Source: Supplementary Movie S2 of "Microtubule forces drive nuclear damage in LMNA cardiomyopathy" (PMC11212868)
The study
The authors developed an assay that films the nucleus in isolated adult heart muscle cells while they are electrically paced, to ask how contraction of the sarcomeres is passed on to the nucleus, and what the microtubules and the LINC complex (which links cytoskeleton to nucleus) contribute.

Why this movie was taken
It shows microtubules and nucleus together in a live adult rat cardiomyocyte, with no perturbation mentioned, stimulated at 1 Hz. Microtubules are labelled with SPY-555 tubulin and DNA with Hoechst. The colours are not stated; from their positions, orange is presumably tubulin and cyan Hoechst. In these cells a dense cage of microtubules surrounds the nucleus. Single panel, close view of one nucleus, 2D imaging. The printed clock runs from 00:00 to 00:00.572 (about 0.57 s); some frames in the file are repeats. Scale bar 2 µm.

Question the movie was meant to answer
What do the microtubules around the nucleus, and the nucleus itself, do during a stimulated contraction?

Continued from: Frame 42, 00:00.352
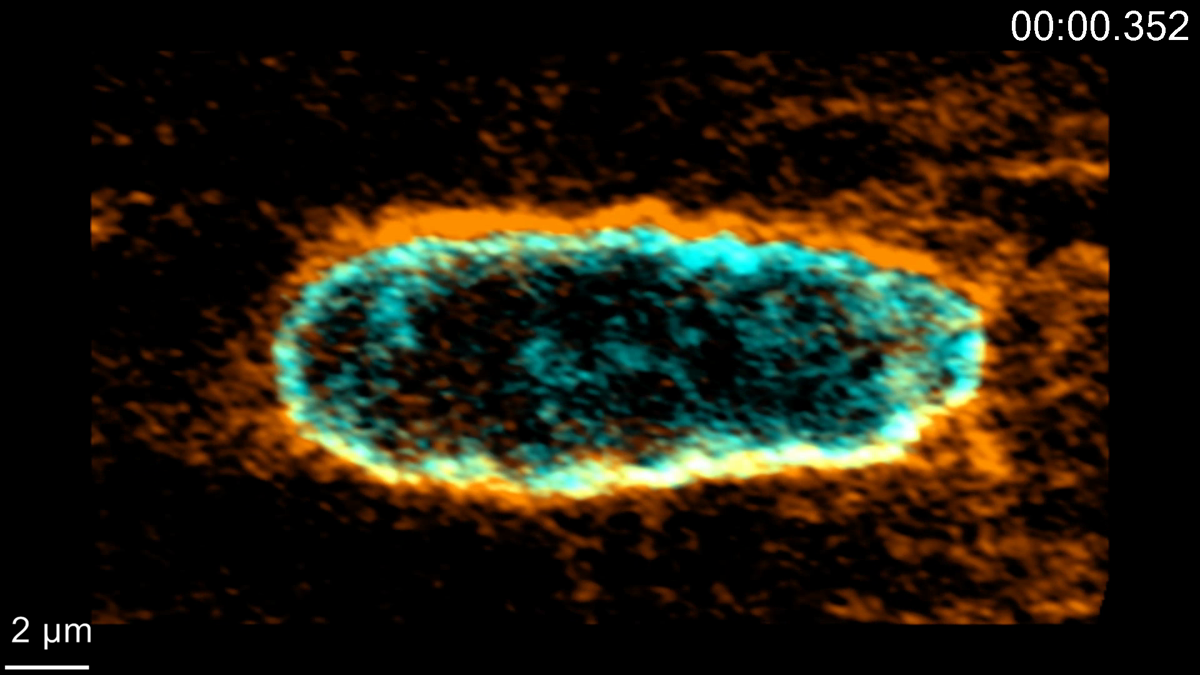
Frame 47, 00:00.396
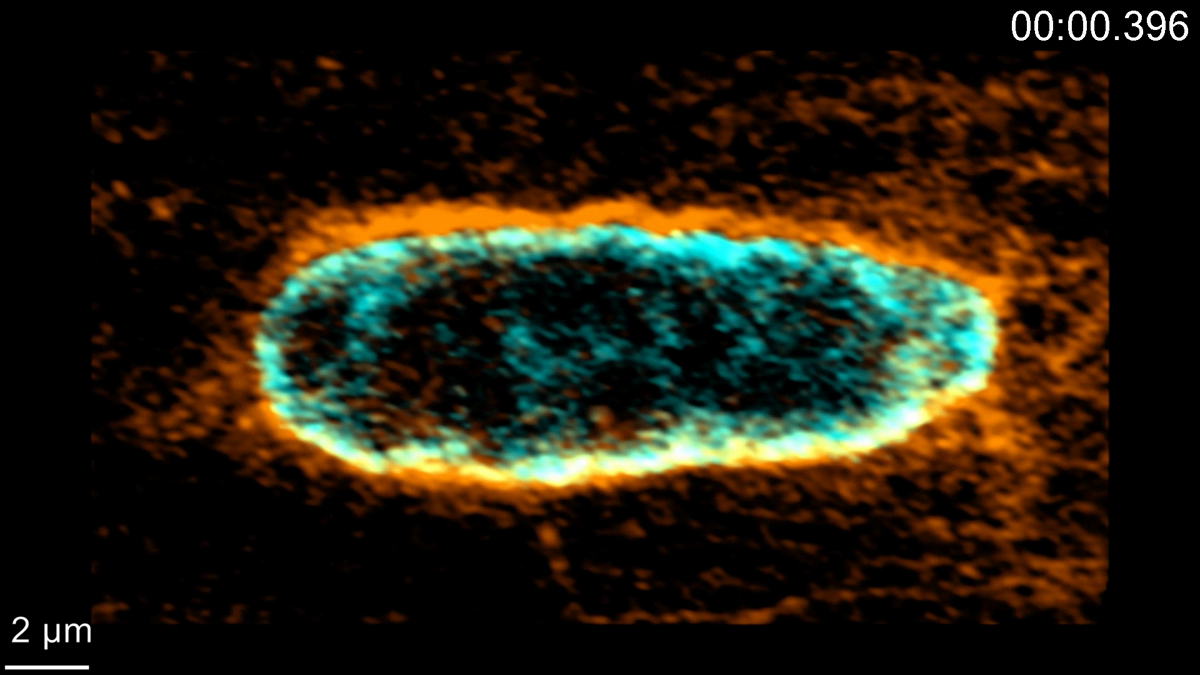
The cell has passed peak systole and is relaxing, and the nucleus is springing back. It relengthens from about 16.9 to 17.6 µm, recovering nearly half of its shortening, with the blunt pole moving outward by about 0.4 µm and the tapered pole by about 0.3 µm. Calcium reuptake is probably letting cross-bridges detach, while compressed titin, the lamina and perhaps microtubules store elastic energy that helps restore length. The recoil is slower than the 1.4 µm compression step.

Most of the chromatin moves about 0.3-0.5 µm toward the blunt end, undoing the slide along the cell, and only texture near the tapered pole stays behind. Relengthening in this step is therefore probably concentrated in the tapered part. The nucleus also looks about 0.2 µm narrower while still short, so its imaged area stays about 7% below rest; it may be shifting out of plane, or its volume may not yet have recovered. Its sideways return continues by another 0.2 µm, back to about the resting line, as expected of a contraction-linked swing.

The step beside the tapered pole softens, but both flanks remain wavy at the same sites, so envelope slack or denting is only partly relieved. The cage stays against the envelope. Tubulin at the tapered pole still forms a transverse band with a bowed strand beyond it, so realignment has barely begun. The oblique bundle is visible again at its old site, now joined to a lengthwise strand, which favours focus over depolymerisation as the reason it faded.

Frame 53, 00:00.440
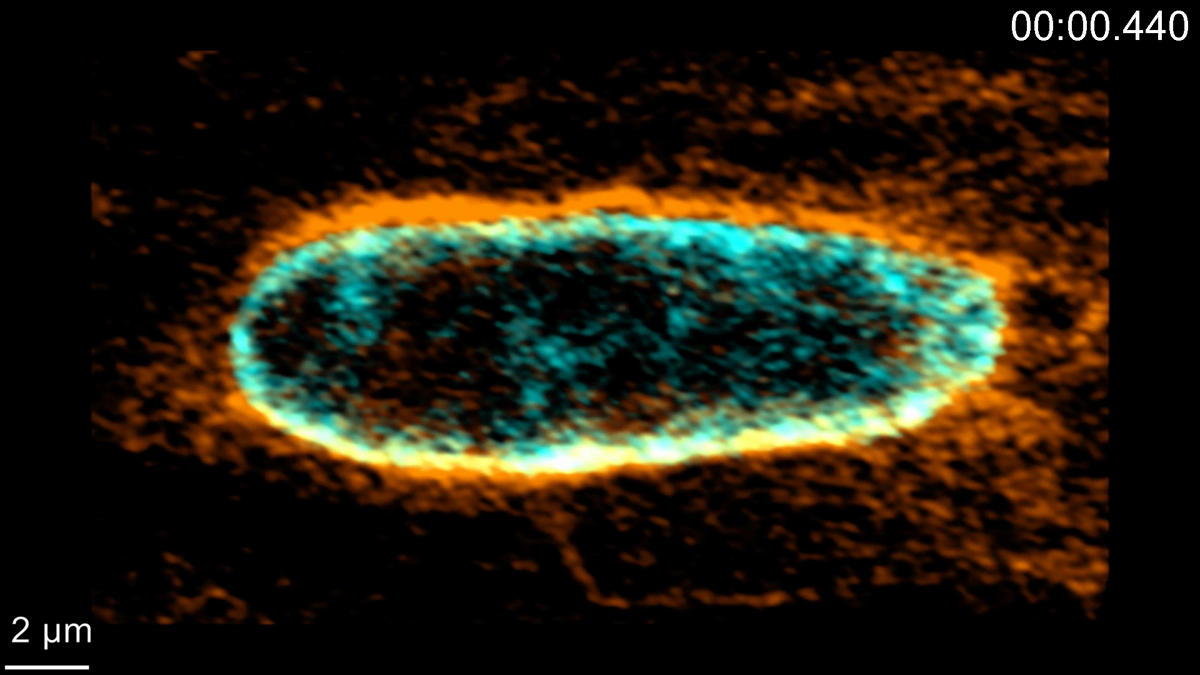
The nucleus is nearly back to its diastolic length as the sarcomeres relengthen: it grows from about 17.6 to 18.4 µm, roughly 0.2 µm short of rest. This step is about as large as the last one, so recovery has been fairly steady and slower than the abrupt compression, as expected if calcium removal and cross-bridge detachment set the pace. The blunt pole again moves most, by about 0.6 µm against 0.1-0.2 µm at the tapered pole. Chromatin near the blunt pole moves outward by about 0.3-0.6 µm, chromatin nearer the centre hardly moves and the tapered half moves the other way, so strain is being released through the interior.

Both flanks lose their waviness, down to the smoothness of rest, supporting reversible wrinkling or denting. Nucleus, cage and nearby strand shift sideways together by about 0.25 µm, continuing the return. They now lie about 0.2 µm beyond the resting line, so the cell overshoots sideways even though the nucleus does not overshoot in length.

The oblique strand still joins a lengthwise one and keeps its attachment. Tubulin at the tapered pole remains more transverse than at rest, with the strand beyond it still curved around a tubulin-poor gap, so microtubule alignment there recovers later than nuclear length. The cage follows the envelope without visible damage.

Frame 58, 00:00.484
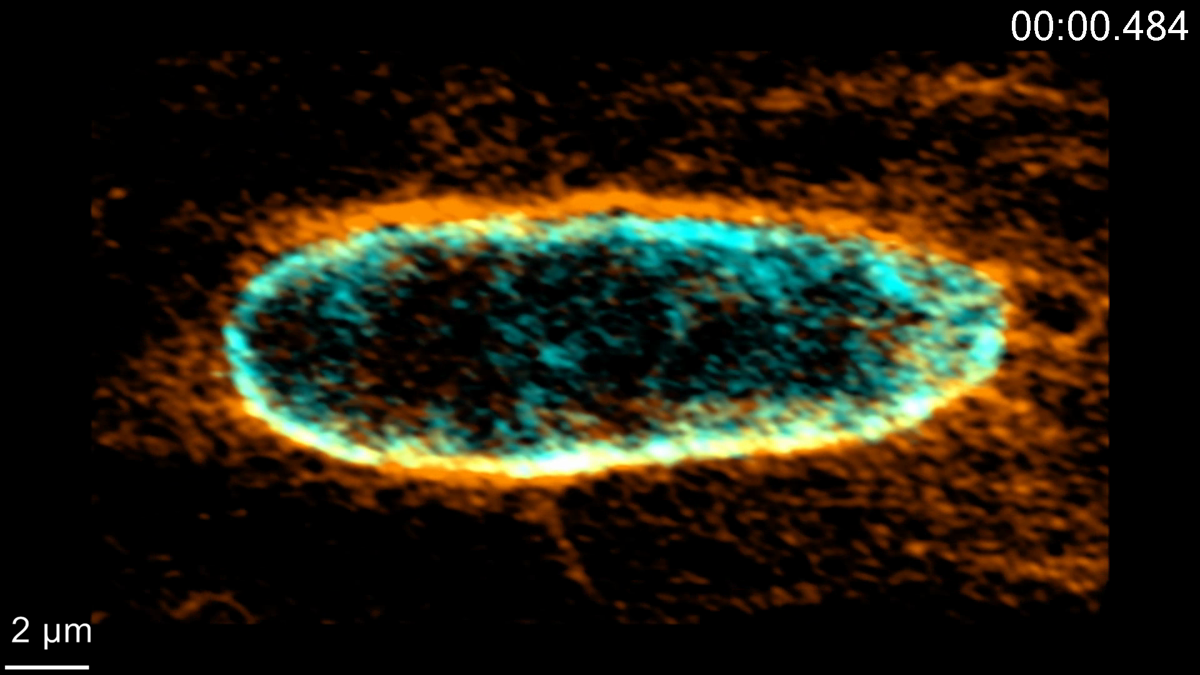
The nucleus has returned to its diastolic length, so its axial deformation is essentially over. It grows by only about 0.2 µm, from 18.4 to 18.6 µm, after steps of 0.7-0.8 µm. This slowing suggests that the sarcomeres are nearly relengthened and the elastic restoring forces are largely spent. The blunt pole again accounts for most of the small movement, while nuclear width hardly changes. The deepest compression was sampled about 90 ms after the last full-length time point, and recovery from it took about 130 ms, with no lasting shortening visible.

The cell has not fully settled. Nucleus and cage still lie about 0.2 µm to one side of their resting line, and tubulin beyond the tapered pole is only partly lengthwise again, with a tubulin-poor gap still beside the tip. These outlast the length change, as might happen if the cytoplasm around the nucleus relaxes more slowly than the nucleus itself.

Tubulin continues to follow both flanks, and the oblique strand keeps its attachment and angle. This fits a cage that deforms and recovers with the nucleus rather than breaking. The strand's lengthwise continuation is fainter, probably from focus or noise rather than disassembly.

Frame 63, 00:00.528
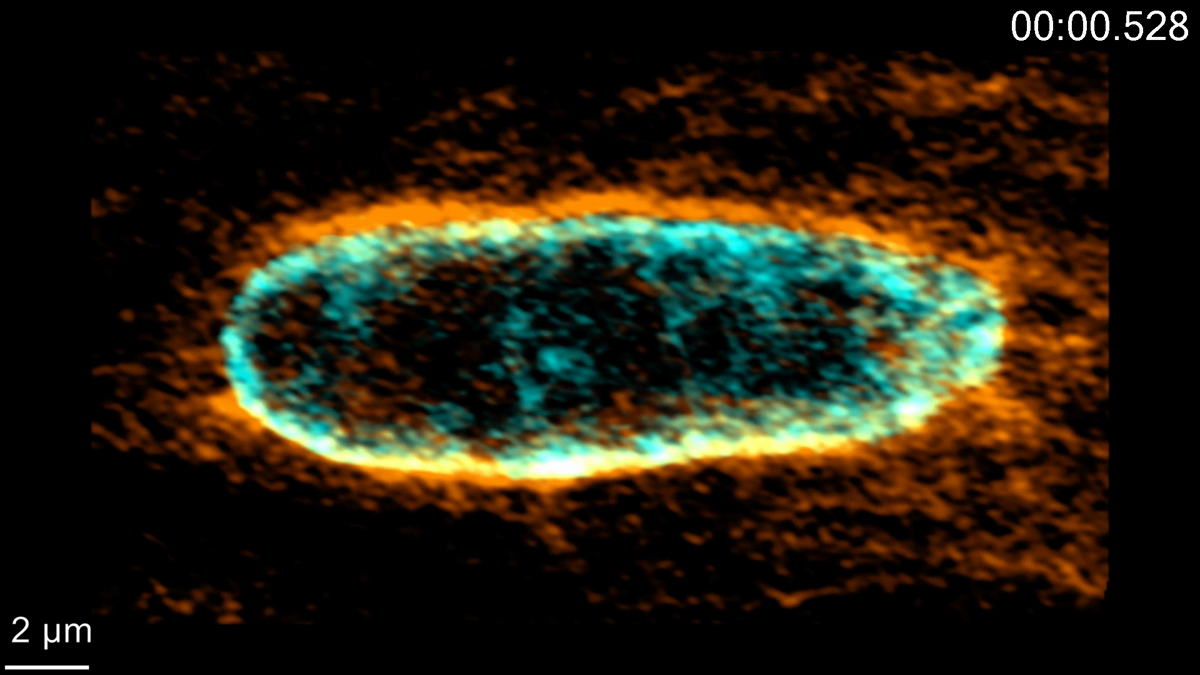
The nucleus has settled at its diastolic length: it stays at about 18.6 µm, with the blunt pole moving by less than 0.1 µm and the tapered pole not measurably. The sarcomeres have therefore probably stopped relengthening. The axial recoil ends without visible overshoot, as expected if the cytoplasm and cage damp the motion, although a brief overshoot could fall between time points. Sideways, the overshoot is only starting to decay, by about 0.05 µm.

The cage still hugs both flanks. Beyond the tapered pole, tubulin is as lengthwise as before contraction, including a strand at the tip, which fits microtubules regaining their resting alignment. The shallow hollow beside this pole, on the flank with the oblique strand, is as deep as it was at rest, so it is the nucleus's normal contour rather than residual damage.

The oblique strand is now only a short stub, probably because it left focus, although detachment cannot be excluded. The Hoechst patch near the tapered pole has dimmed and central chromatin looks different, but without directed movement, so focus or noise is likelier than renewed strain.

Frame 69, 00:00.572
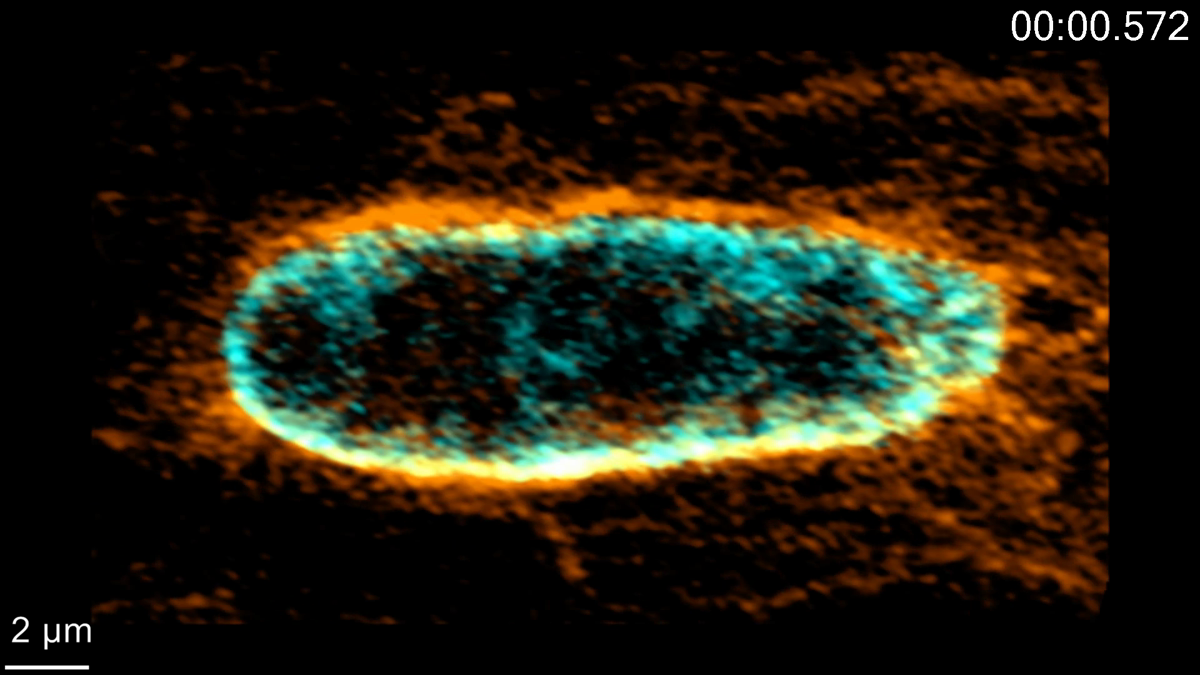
The cell stays in diastole, with the nucleus resting at about 18.6 µm and neither pole measurably moved. A third time point at this length supports full elastic recovery of length within one beat. The sideways offset is still shrinking, to about 0.1 µm from the starting line. At 1 Hz the next contraction would come well after this movie ends, so repeatability is untested.

The oblique tubulin strand is longer and clearer again, in line with its old site on the flank. That makes detachment less likely and favours focus as the reason it looked like a stub. The tapered pole has regained its pre-contraction contour. Tubulin beyond it is again about as lengthwise as before contraction, though the strand at the tip is fainter. Alignment there therefore departed from rest during the beat and returned, which supports a link to load, with the caution that the plane through this end changed too.

Across the beat, cage and nucleus deformed and recovered together. That shows close coupling, but not whether microtubules drive, resist or merely follow nuclear compression; separating these needs microtubule or LINC disruption.

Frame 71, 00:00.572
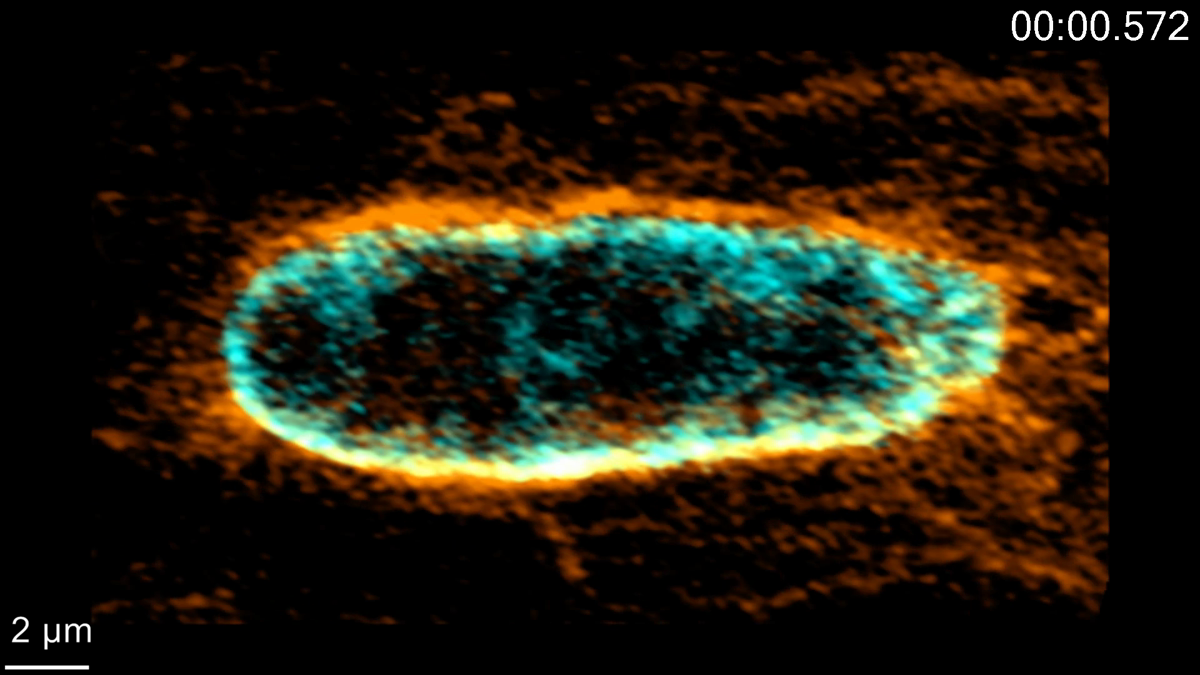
The cell shows no new biology here: the clock still reads 00:00.572 and the nucleus, chromatin texture and every tubulin strand are identical, so this is a repeat of the last recorded moment. It therefore adds no evidence that diastole lasts longer or that the microtubule cage is unusually stable.

The support for recovery remains the separate time points at 484, 528 and 572 ms, all with the nucleus at about 18.6 µm. They show that this nucleus regained its resting length after one compression of roughly 9%, with the cage still against its flanks. What happens on the next beat, and whether the microtubules or LINC complexes carry the load, stays open.

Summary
In a paced heart muscle cell, calcium-triggered sarcomere shortening squeezes the nucleus along the cell axis, and relaxation lets it recoil. From 0 to 220 ms this nucleus rested at about 18.6 µm within its microtubule cage, so the cell was probably in diastole. At 264 ms it kept its length, but nucleus and microtubules had already swung sideways by about 0.2 µm and the strand at the tapered pole had bent, probably the start of contraction. By 308 ms it had shortened to about 17.2 µm, and by 352 ms to about 16.9 µm, roughly 9% below rest. Both poles moved inward overall and the flanks became finely wavy. It then relengthened to 17.6 µm at 396 ms, 18.4 µm at 440 ms and 18.6 µm at 484 ms, and stayed there to 572 ms. The deepest sampled compression came within about 90 ms of full length, and recovery took about 130 ms. The sideways swing peaked at 308 ms, returned, overshot by about 0.2 µm at 440 ms and was still decaying at the end. The cage stayed against the envelope and recovered with it. Stored elastic energy in titin, lamina or microtubules probably aided the recoil, but calcium, sarcomeres and force were not imaged.

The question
The movie answers this partly. The nucleus is clearly compressed lengthwise and recovers within one beat: compare 00:00 and 176 ms (rest), 308 and 352 ms (compressed), and 484 and 572 ms (recovered). The perinuclear microtubules follow the envelope in and out without visible separation or breakage. Beyond the tapered pole, tubulin becomes less lengthwise than in any resting moment from 264 to 440 ms: a straight strand turns into a hook, and a transverse band caps the pole from 308 ms. It is partly lengthwise again at 484 ms and back in the resting range at 528 ms. Bending under load explains this well, and in other work cardiomyocyte microtubules buckle as sarcomeres shorten [PMC9633452]. However, the plane through this end also changed, so single microtubules cannot be followed with certainty. Reviews describe the cage as protecting the nucleus from deformation [PMC13070253], but this movie cannot show whether it drives, resists or merely follows compression, or whether LINC complexes carry the load. It covers one nucleus, one beat and one plane.

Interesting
1. The nucleus shortens without clear widening (at most 0.2 µm), and at 396 ms it is even about 0.2 µm narrower while still short. Constant volume with even bulging predicts about 0.3 µm of widening at peak. In the companion actin movie, another nucleus shortened about 7% and widened about 5%, roughly conserving volume, so bulging or tilting out of plane is likelier here than volume loss. Confidence is low; fast volumetric imaging of the envelope would test it.

2. Both flanks become finely wavy at 308 and 352 ms, stay so at 396 ms and are smooth by 440 ms. The waves keep their places on the nucleus between time points. On the flank opposite the oblique bundle tubulin shares them, with crests about 1.6-1.8 µm apart toward the tapered pole. Confidence is good that they are real. The spacing suggests denting by adjacent sarcomeres; in the companion actin movie, sarcomeres spaced about 1.6 µm during contraction partly line up with ripples on one nuclear flank. Envelope wrinkling remains possible. Labelling lamin and Z-discs together would decide; nocodazole would test the cage's role.

3. The blunt pole travels about 1.3 µm inward by 352 ms, the tapered pole about 0.5 µm or less. Part of this is the whole nucleus sliding along the cell between 308 and 352 ms, because chromatin throughout moves the same way; the slide is undone by 396 ms. Confidence in the slide is moderate. Unequal pull from the two cell ends could cause it, and stiffness may also differ between the poles. Tracking nearby sarcomeres over many beats, with and without LINC disruption, would separate these.

